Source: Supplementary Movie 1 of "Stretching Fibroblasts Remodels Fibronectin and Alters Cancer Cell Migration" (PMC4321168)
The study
The authors use a microfluidic device with a thin, suspended PDMS membrane that can be stretched by vacuum. They grow human prostatic normal tissue-associated fibroblasts (NAFs) on it, with or without an overnight stretch, and test what mechanical stretch does to the fibroblasts and to cancer cells cultured with them.

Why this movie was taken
It is the unstretched control of the co-culture migration assay. SCC61 human head and neck squamous carcinoma cells, labelled with CellTracker Green (green), were loaded on top of NAFs in the device and incubated overnight before live imaging at 37°C. The fibroblasts carry no stated label and are seen in the grey transmitted-light image. Single panel. The Methods give one image every 5 min for 12 h for migration assays; the file has about 147 distinct frames, which fits, and the other frames are repeats. No clock or scale bar is printed; the scale is not stated for this movie.

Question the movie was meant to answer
How does a cancer cell move over time when cultured with unstretched fibroblasts, and how does its path relate to the position and long axis of a nearby fibroblast?

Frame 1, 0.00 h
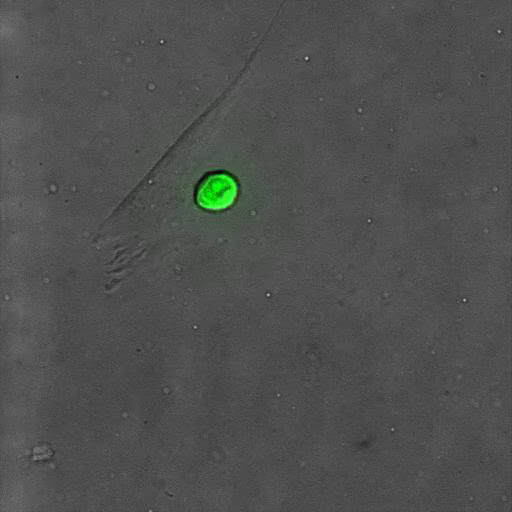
A single SCC61 carcinoma cell shares this part of the membrane with what is probably one prostatic fibroblast. CellTracker Green is trapped in the cytoplasm by reaction with thiols, so it marks the cancer cell's body but says nothing about adhesion or signalling. The fibroblast is unlabelled and so thinly spread that mainly one long, straight edge shows, along with a few short folds near one end. That taut edge suggests contractile actomyosin bundles pulling between adhesions, and the folds may be ruffles in the cell or wrinkles it pulls into the soft PDMS; the image cannot separate these.

Fibroblasts are known to deposit and align fibronectin and other matrix, secrete motility factors, and offer their own surface as a track. A carcinoma cell crawls by extending actin protrusions, gripping through integrins or cadherins, and contracting its rear. Without prior stretch, this movie gives the baseline for how far such cues guide it.

At the start the cancer cell is compact and almost round, with a sharp outline and no visible protrusion, so it has no obvious front even after overnight incubation. It lies beside the fibroblast's clear edge, probably on its faint body, though the fibroblast's other border is too indistinct to confirm contact.

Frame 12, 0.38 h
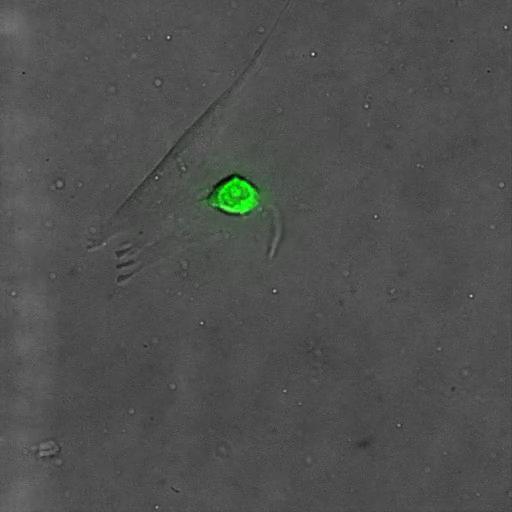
The carcinoma cell is starting to polarise: over about 23 minutes it changes from nearly round to angular. It keeps its compact outline at first, then draws out a point on the side facing the fibroblast's folded end. Corners like this form where adhesions hold while the cortex between them contracts, so the cell has probably gripped what lies beneath it.

Relative to debris on the membrane, its body has shifted steadily by roughly a third of its diameter away from the fibroblast's clear edge. The pointed side may therefore be a stretched rear. No spread lamella is visible on the opposite side to mark a front. A curved strand about one cell diameter long has just appeared beyond that side, but it is sharply bounded, lies outside the cell outline and carries no CellTracker above its surroundings. It is more likely passing debris than the rim of a lamella, so the front is not yet defined.

The fibroblast's long edge holds its place while its end folds become more distinct and parallel, consistent with continuing traction or ruffling there.

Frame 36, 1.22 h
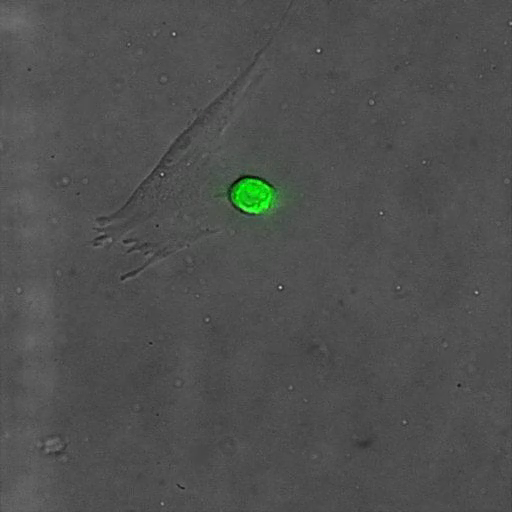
The carcinoma cell fails twice to sustain its outward pull before it resumes moving away from the fibroblast's long edge. By 0.52 h its corners have smoothed to an oval and the body has recoiled about a fifth of its diameter, partly toward its former point. It edges out again by about a quarter diameter until 0.70 h, then slips back a similar distance and becomes rounder by 0.87 h. A net outward move of about 0.4 diameter follows by 1.22 h. Each return fits a weak outer grip giving way while fibroblast-side attachments still pull. The strand beyond the cell is gone by 0.45 h with no trace of a lamella, as expected for drifting debris. The leading margin now looks softer and irregular, probably a new thin protrusion, while a faint thread on the fibroblast side may be a retraction fibre.

The fibroblast's body and inner border are clearer, perhaps because it is contracting and thickening, though focus may contribute. At its folded end, the outermost lower tip holds while the folds between tips move inward and form tapered spikes. This suggests retraction between lasting adhesions, making membrane wrinkles alone less likely.

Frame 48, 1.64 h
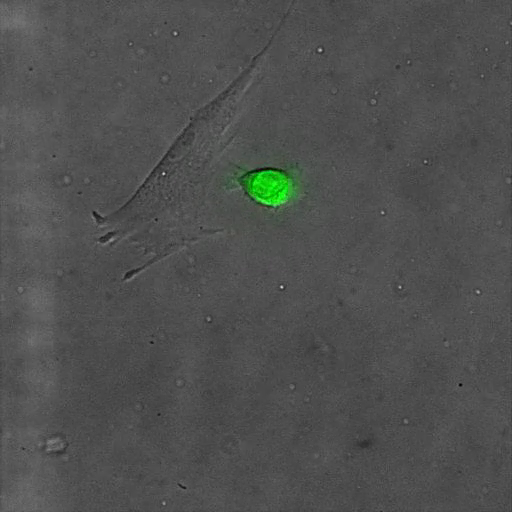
The carcinoma cell now looks polarised, with a tapered rear toward the fibroblast and a broad, rounded front leading away. It advances about 0.4 of its diameter in 25 minutes, pausing midway, and its path bends: it first moves away from the fibroblast's long edge, then veers toward the fibroblast's narrow end. The net step is therefore oblique but closer to the fibroblast's long axis than before. This is only one short turn, so guidance by the fibroblast or its matrix remains a guess.

The threads trailing from the pointed rear are probably retraction fibres still held by adhesions. Others at 1.57 h radiate from the flank and are mostly gone by 1.64 h, which fits filopodia probing the surface, or fibres letting go.

The fibroblast's folded end is not simply retracting: one corner extends outward until about 1.50 h, then curls back into a thick, dark tip. The opposite tip stays anchored while the folds between them flatten, suggesting that protrusion and contraction alternate around lasting adhesions.

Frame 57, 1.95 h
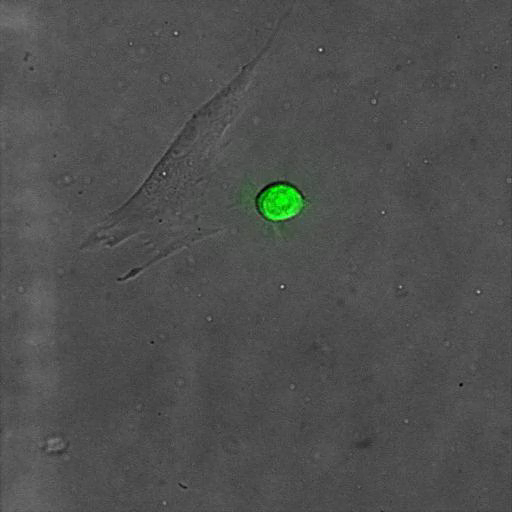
The carcinoma cell lets go of its rear and then loses its polarity altogether. It barely moves until 1.74 h, its pointed rear still tethered by threads toward the fibroblast. The body then moves away as the point blunts by 1.81 h and is gone by 1.88 h, supporting the idea that these rear attachments were restraining it. Spikes fan out from the front at 1.81 h but are mostly lost as the cell rounds up, so contraction has probably outpaced new adhesion. A thread and a small point remain at 1.95 h.

The net step is about 0.4 diameter, mostly across the fibroblast's long axis and away from it. Only the last, small shift runs roughly parallel to that axis, now toward the folded end, so the earlier turn toward the narrow end was not sustained.

At the fibroblast's folded end, the curled upper tip draws inward. By 1.88 h a thin, pointed protrusion extends beyond it from the neighbouring folds and persists, consistent with renewed protrusion, while the lower tip nearly holds its place.

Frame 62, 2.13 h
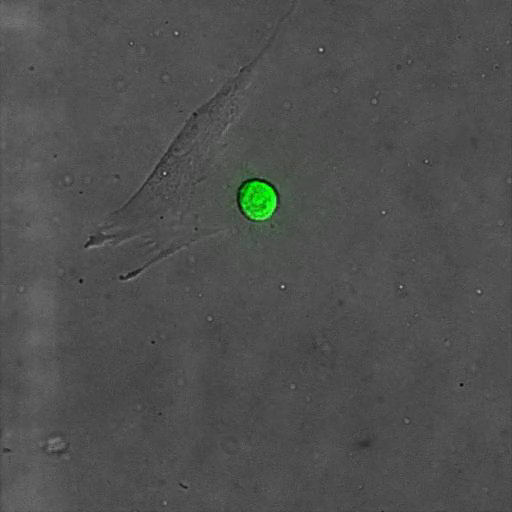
The carcinoma cell reverses, losing roughly half a diameter of its progress away from the fibroblast as it becomes almost perfectly round. It moves slowly until 2.06 h, while a small point still holds on its far side. By 2.13 h the point and the thread beneath the cell are no longer visible, and the body has made about two-thirds of the return step. This abrupt move fits elastic recoil after the far-side grip failed, with attachments on the fibroblast side still pulling. Faint haze toward the fibroblast hints at such contacts, but fluorescence spread could produce it, and a loosely held cell might also roll. The step runs obliquely, toward both the fibroblast and its folded end, so it is not clear tracking along the long axis.

The fibroblast's thin protrusion at its folded end was short-lived: it draws inward and thickens into a dark tip. The lower tip gives way only slightly, suggesting contraction now dominates there.

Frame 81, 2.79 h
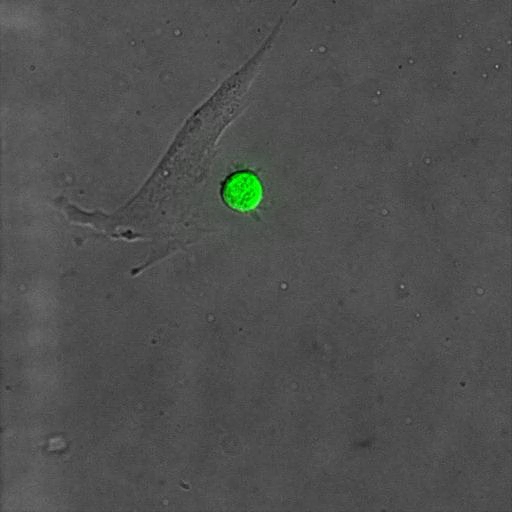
The carcinoma cell tries to spread again, but its grip on the side away from the fibroblast fails. The round body first eases about 0.4 diameter toward the fibroblast until 2.37 h. By 2.62 h it has elongated and shifted back outward and toward the narrow end, with fine spikes at both ends that are probably filopodia or retraction fibres under tension. By 2.79 h it is round again and has returned about 0.4 diameter in two steps over roughly ten minutes, as much toward the folded end as toward the fibroblast. A second quick return like this favours elastic recoil on attachments at that side over rolling, though their substrate is unseen. The stretch and its return nearly cancel, so the net step, mostly across the fibroblast's long axis, comes from the first slow drift. The cell is not tracking along that axis.

The fibroblast is remodelling its folded end, so contraction dominated there only briefly. A ruffled lamella emerges from about 2.48 h and extends away from the cancer cell, while the dark tip is drawn inward and the long-anchored lower tip yields and thins. Its inner border sharpens into a concave edge, as expected under contractile tension.

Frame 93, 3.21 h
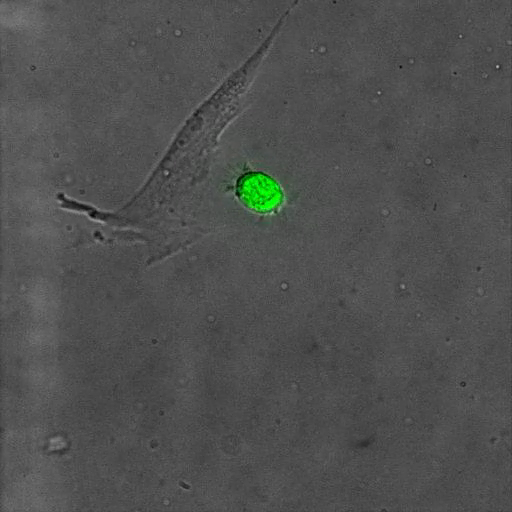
The carcinoma cell repolarises and pulls outward again, the opposite of its last recoil. It stays round and nearly in place until 2.93 h, with a fine spike on the side away from the fibroblast, then moves that way in small steps. At 3.07 h a faint spiky fringe lies ahead of it, probably filopodia or a thin lamella. The fringe fades by 3.21 h as the body becomes oval, with short, blunt projections at its front. A fan of spikes now faces the fibroblast, consistent with retraction fibres on the persistent rear attachments suggested earlier. The net gain, about 0.4 diameter, mostly cancels the previous return. The path and stretch are mainly across the fibroblast's long axis, so axial guidance remains unsupported.

The fibroblast narrows its ruffled lamella into a thick, straight process, which extends until about 3.07 h and then draws back slightly. Its lower tip retracts steadily and loses its dark knob, suggesting the adhesion there is releasing.

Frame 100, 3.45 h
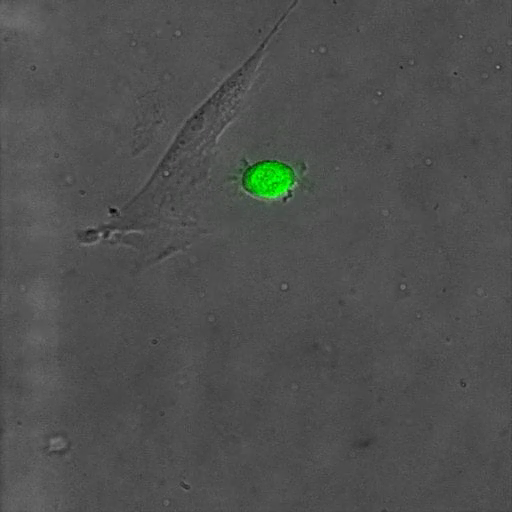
The carcinoma cell keeps its grip and turns, without the recoil that ended its earlier outward pulls. A thin spike reaches out on the side away from the fibroblast at 3.35 h, then a faint fan, probably a thin lamella, spreads there at 3.38 h as the body moves outward. By 3.45 h the body has veered toward the fibroblast's narrow end and lengthened, with spikes still on the fibroblast side and small dark flaps at the outer end, probably ruffles. Opposing attachments likely keep it stretched. The net step, about a third of a diameter, is nearly parallel to the fibroblast's long axis, but it sums two differently directed legs, so axial guidance is possible rather than shown.

The fibroblast quickly withdraws its thick process, which collapses into a dark stub by 3.35 h and a small knob by 3.45 h, as expected when adhesion fails under contraction. Meanwhile, a new rounded lobe extends from the neighbouring folds, so protrusion has shifted site rather than stopped.

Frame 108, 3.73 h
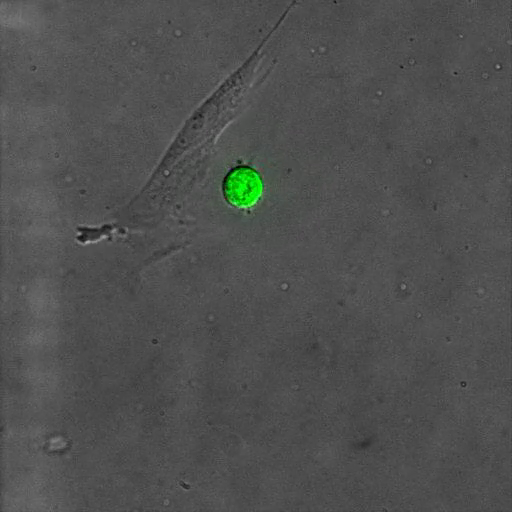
The carcinoma cell loses the outer grip that had kept it stretched, so the recoil missing from my last note was only delayed. At 3.56 h it is shortening, with a point still holding on the side away from the fibroblast and a dense fan of spikes facing the fibroblast. By 3.63 h the point and most spikes are gone and the body is round. It ends about 0.65 diameter back, closer to the fibroblast and its folded end. The return comes in steps, so attachments probably fail in succession. The path leans closer to the fibroblast's long axis than to the perpendicular, but a recoil reflects where old adhesions lie, not necessarily guided crawling.

At the fibroblast's folded end, the new lobe flares into a dark, forked rim by 3.56 h, then thickens and draws in slightly, suggesting ruffling without firm attachment. The small upper knob disappears. Fine folds also open along the inner border near the narrow end by 3.63 h, perhaps a new ruffle, so protrusion is not confined to one end.

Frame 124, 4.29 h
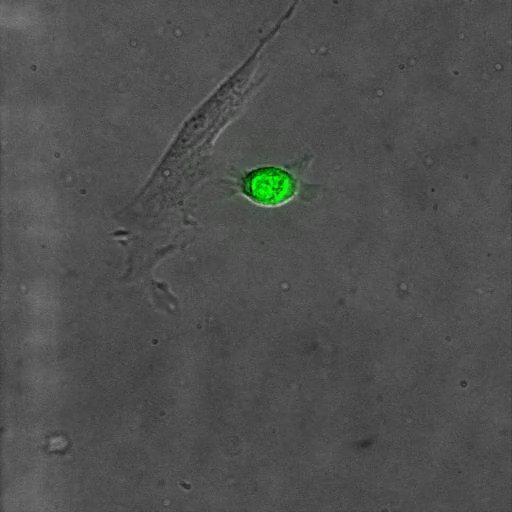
The carcinoma cell makes another outward pull, and this time the order of events is clearer. It stays round while edging about a third of its diameter away from the fibroblast, and fine spikes appear at its outer side by 4.12 h. It then pauses as spikes become visible on the fibroblast side at 4.19 h, before advancing a similar distance and stretching into a lemon shape by 4.29 h. Thin flaps now spread at the outer end, opposite a fan of threads. Probably the outer filopodia gripped first, and the tension then drew out rear retraction fibres, though new rear filopodia are possible. Path and stretch are both oblique to the fibroblast's long axis, so axial guidance remains unsupported.

The fibroblast reels in its dark forked lobe until only a small remnant is left, consistent with the weak attachment suggested earlier. Meanwhile, a pale lamella grows from the lower corner from 3.84 h and becomes a ruffled flap by 4.29 h, extending roughly along the cell's long axis, so protrusion again shifts to a neighbouring site.

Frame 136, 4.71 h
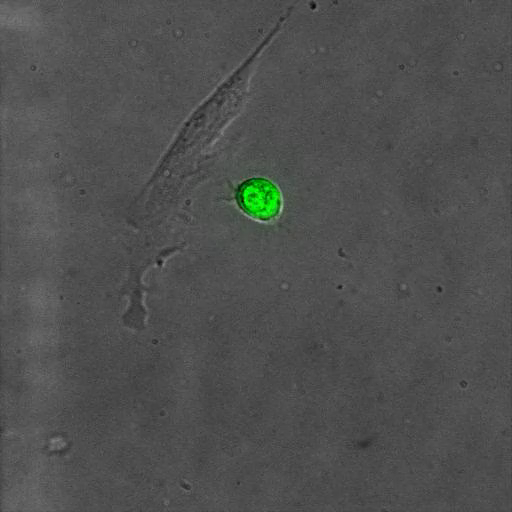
[4.71 h] The carcinoma cell again loses its outer grip, but this time it moves almost parallel to the fibroblast's long axis, toward the folded end. It stays stretched nearly in place until 4.57 h, while its outer flaps give way to changing spikes and a fine spike appears beneath it, toward the folded end. By 4.64 h most outer spikes are gone and the body has rounded and moved, and it continues to an egg shape, about 0.4 diameter from its previous position. The remaining clear spikes point more directly at the fibroblast than the path does, so recoil along them is not the whole explanation; less visible attachments toward the folded end may also have pulled. One aligned step of this kind does not establish axial guidance.

The fibroblast first lengthens its ruffled flap, then collapses it into a dark knob by 4.57 h, suggesting weak adhesion. Beside it, a broad pale process extends and flares along its long axis, leaving a concave, probably tensed edge between them.

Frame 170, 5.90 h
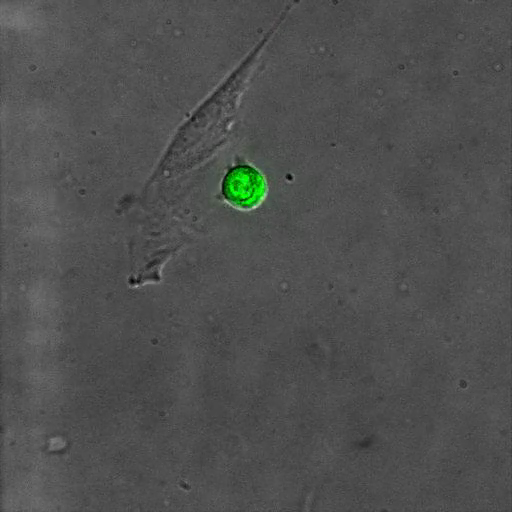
The carcinoma cell keeps changing which attachments dominate, and the net result is a move of about 0.4 diameter toward the fibroblast, almost perpendicular to its long axis. It shifts inward by 4.92 h, elongating obliquely with spikes at the pole away from the fibroblast's narrow end. By 5.09 h those spikes are gone, and the body has moved toward that narrow end. It then stays stretched between a pointed attachment facing the fibroblast and outer spikes, edging outward until 5.51 h. At 5.69 h three spiked corners suggest competing grips; by 5.90 h the outer one is gone and the cell is round and nearer the fibroblast. Only fibroblast-side projections remain, supporting lasting attachments there rather than axial guidance.

The fibroblast's flared process darkens, narrows to a tail, then splits into stubby branches by 5.51 h. Probably its rim is catching on scattered adhesions during retraction. By 5.90 h the tip has withdrawn about one cancer-cell diameter, while a dark ruffle appears at the lower part of the long edge.

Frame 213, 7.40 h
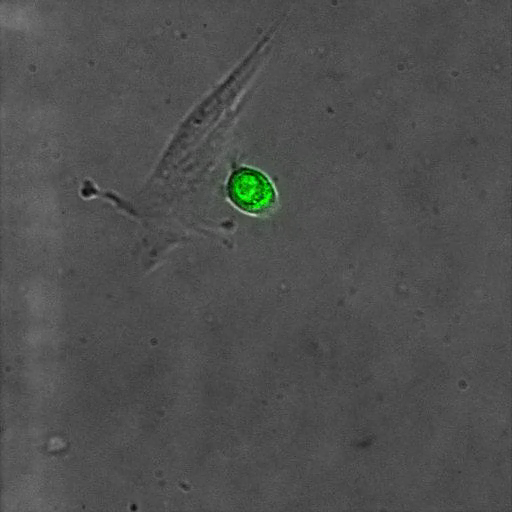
The carcinoma cell makes two outward pulls, and the first ends in another recoil. It starts round, edges away from the fibroblast and stretches into a lemon shape by 6.56 h. By 6.73 h it has rounded up and slipped back about a third of its diameter, losing almost all of that gain, as expected when the outer grip fails. It moves out again by 6.91 h and lengthens by 7.22 h, with fine outer spikes and finally a thin rim, probably a lamella, on its outer side. Dark projections toward the fibroblast persist, so opposing grips probably cap the net gain at about 0.2 diameter, mostly across the fibroblast's long axis.

The fibroblast reorganises more. Its edge ruffle grows into a pale, splayed process pointing away from the cancer cell, then narrows by 6.91 h into a dark, beaded strand with a knobbed tip, as expected when a lamella collapses onto few adhesions. A second process extends on the opposite side and forks, stopping short of visible contact with the cancer cell. Meanwhile the old folded end thins and draws in, leaving arched edges that suggest tension between the processes. With protrusion now directed sideways, the fibroblast's single long axis becomes a less clear guide.

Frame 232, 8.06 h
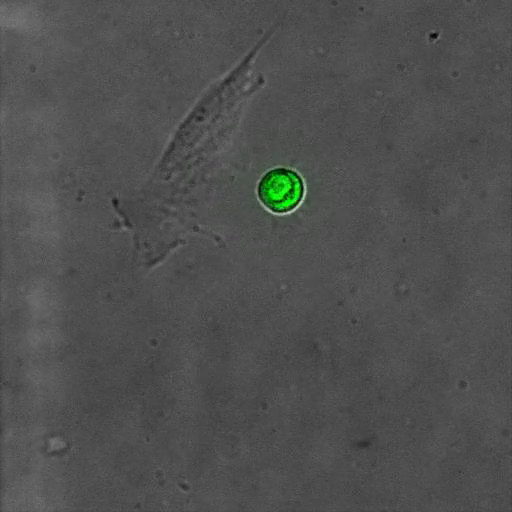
The carcinoma cell finally lets go on the fibroblast side, and this time it springs outward rather than back. It first recoils about a quarter diameter and rounds up until 7.57 h, then moves outward and draws out a dark, pointed rear that meets the fibroblast's border at 7.92 h. By 7.99 h that point is gone while the body, still slightly elongated, has moved only a little. By 8.06 h the cell is round, having jumped about 0.4 diameter outward in a single interval of about five minutes. Loss of the rear point just before the jump fits tension released by rear detachment, so the fibroblast-side grip I called lasting was not permanent. The net gain is about 0.65 diameter, oblique to the fibroblast's long axis but more across it than along it, leaving visible space between the cells.

The fibroblast shortens its knobbed strand slowly, then withdraws it abruptly after 7.92 h. Specks near its former tip may be membrane left at old adhesions. The forked process also thins, while a short, dark-tipped process separates from the inner border near the narrow end, moving protrusion there.

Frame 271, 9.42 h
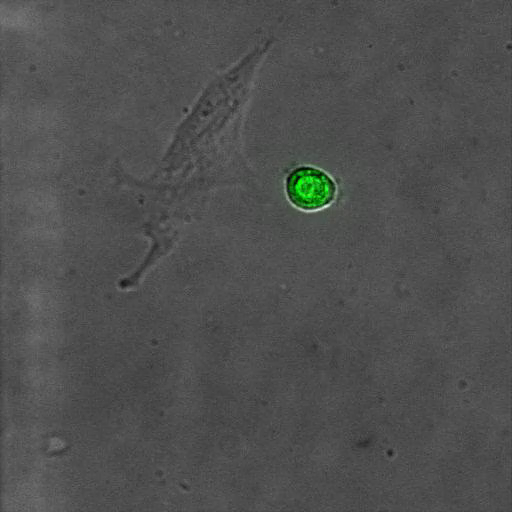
The carcinoma cell gains more ground, about 0.65 diameter farther from the fibroblast, in two bursts separated by a slow re-gripping phase. It steps outward by 8.23 h, stays nearly round until an outer protrusion appears at 8.65 h, then elongates as its body shifts about a quarter diameter toward the fibroblast's folded end. By 9.17 h it is stretched between opposing points. The fibroblast-facing point then shrinks and is gone by 9.42 h, while the body moves toward the narrow end and slightly outward. This supports rear release under tension, with only small outer projections left. The last step lies fairly close to the fibroblast's long axis, but the net path runs slightly more across it, so sustained axial guidance remains unsupported.

The fibroblast withdraws its forked process by about 8.5 h, but a faint corner of its inner border then runs up to the cancer cell's near side at 8.58, 8.75 and 9.24 h. A gap is visible by 9.42 h. The cells may therefore be physically tethered for part of this phase, though their membranes are not resolved. After brief protrusions on its far side, the fibroblast extends a straight, dark-tipped tail from the folded end. It thereby regains a clearer long axis, probably by concentrating protrusion there.

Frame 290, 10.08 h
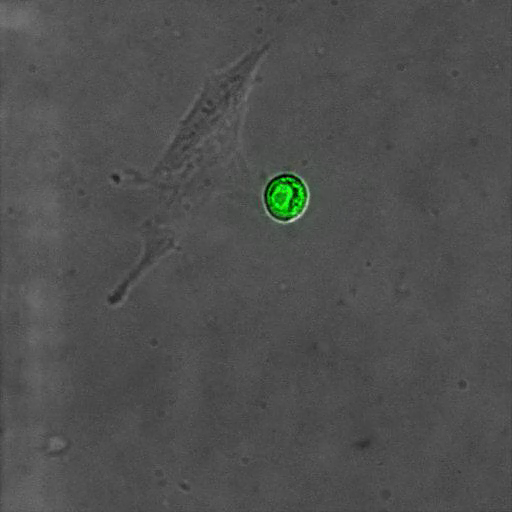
The carcinoma cell loses its outer grip again and returns about half a diameter, more toward the fibroblast's folded end than straight toward the fibroblast. It barely moves until 9.66 h while a fine outer point forms. This becomes a tapered pole with small spikes by 9.84 h as the body drifts about a third of its diameter, almost entirely toward the folded end. By 9.91 h dark points also face the fibroblast. By 10.01 h the outer point is gone and the cell is round, having stepped back about a third of a diameter in five minutes, and it continues by 10.08 h. Loss of outer grip under tension fits best, so fibroblast-side attachments probably re-formed or were never all released at 9.42 h. The rapid return runs more across the fibroblast's long axis than along it, but with the earlier drift the net path lies closer to that axis. That path combines a drift with a recoil, so it does not show guided crawling.

The fibroblast lengthens its tail along that axis, mostly after 9.87 h, while its narrow end draws in slightly, hinting at a slow shift toward the tail. A far-side process contracts to a dark tip. The fibroblast's faint corner runs up to the cancer cell's near-side points at 9.91 h, so contact-mediated pulling is possible, though the membranes are not resolved.

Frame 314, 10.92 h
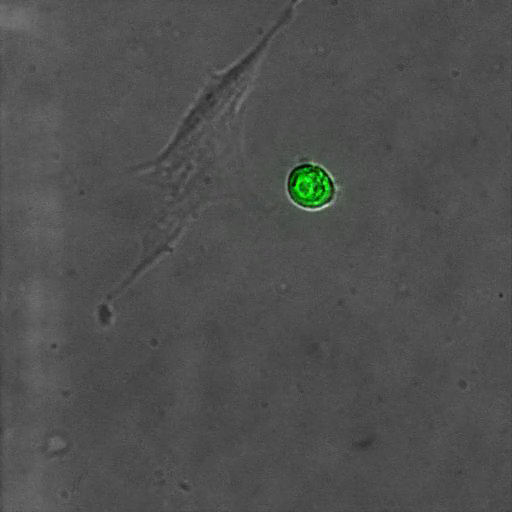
The carcinoma cell breaks out of a three-way tug and springs outward, as it did at 8.06 h. It first drifts about a quarter diameter toward the fibroblast, whose faint edge runs to a small point on the cancer cell at 10.22 h, strengthening the case for contact-mediated pulling. By 10.36 h it is triangular, gripping near the fibroblast, on its outer side and through a tail toward the folded end. It creeps outward until 10.64 h; by 10.78 h the fibroblast-side corner and tail are gone and the round body has jumped half a diameter, as expected when rear grips fail under tension. Small outer projections follow. The net path, about 0.6 diameter, leans closer to the fibroblast's long axis than across it, but the jump runs more across, so guidance stays unproven.

The fibroblast lengthens at both ends, which corrects my suggested shift toward the tail. Its narrow end extends about one cancer-cell diameter, mostly after 10.36 h, while its body slims and the far-side process loses its dark tip, so protrusion is now bipolar.

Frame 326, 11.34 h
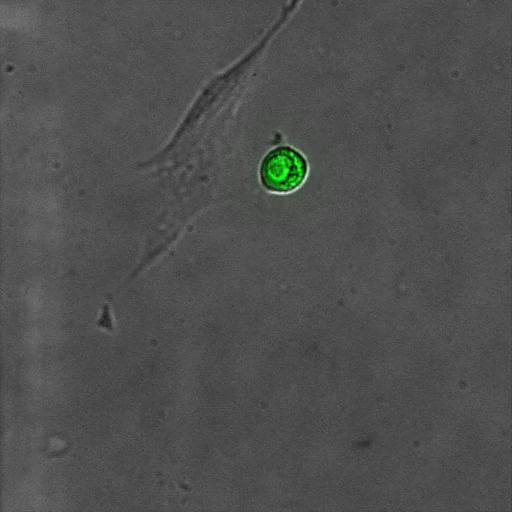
The carcinoma cell gives back its latest outward gain, but this time it glides instead of snapping back. After the small projections on its outer side disappear by 10.99 h, the round body moves toward the fibroblast in fairly even steps that slow after 11.20 h. It covers about 0.65 diameter, almost perpendicular to the fibroblast's long axis, so axial guidance is again unsupported. Small, changing flaps persist on the side toward the fibroblast's narrow end and condense into a dark, stalked knob by 11.34 h, probably a ruffle folding back or a retracting lamella. Crawling with weak adhesion could explain this smooth return, as could slow pulling through unseen fibroblast-side contacts. The cell now lies close to the fibroblast's faint border, though contact is unresolved.

The fibroblast keeps its overall axis, but its tail thins until the link to the dark tip is barely visible, while that tip reshapes into a triangle. The tip is probably still anchored as the shaft is stretched or drained of cytoplasm; detachment is not shown.

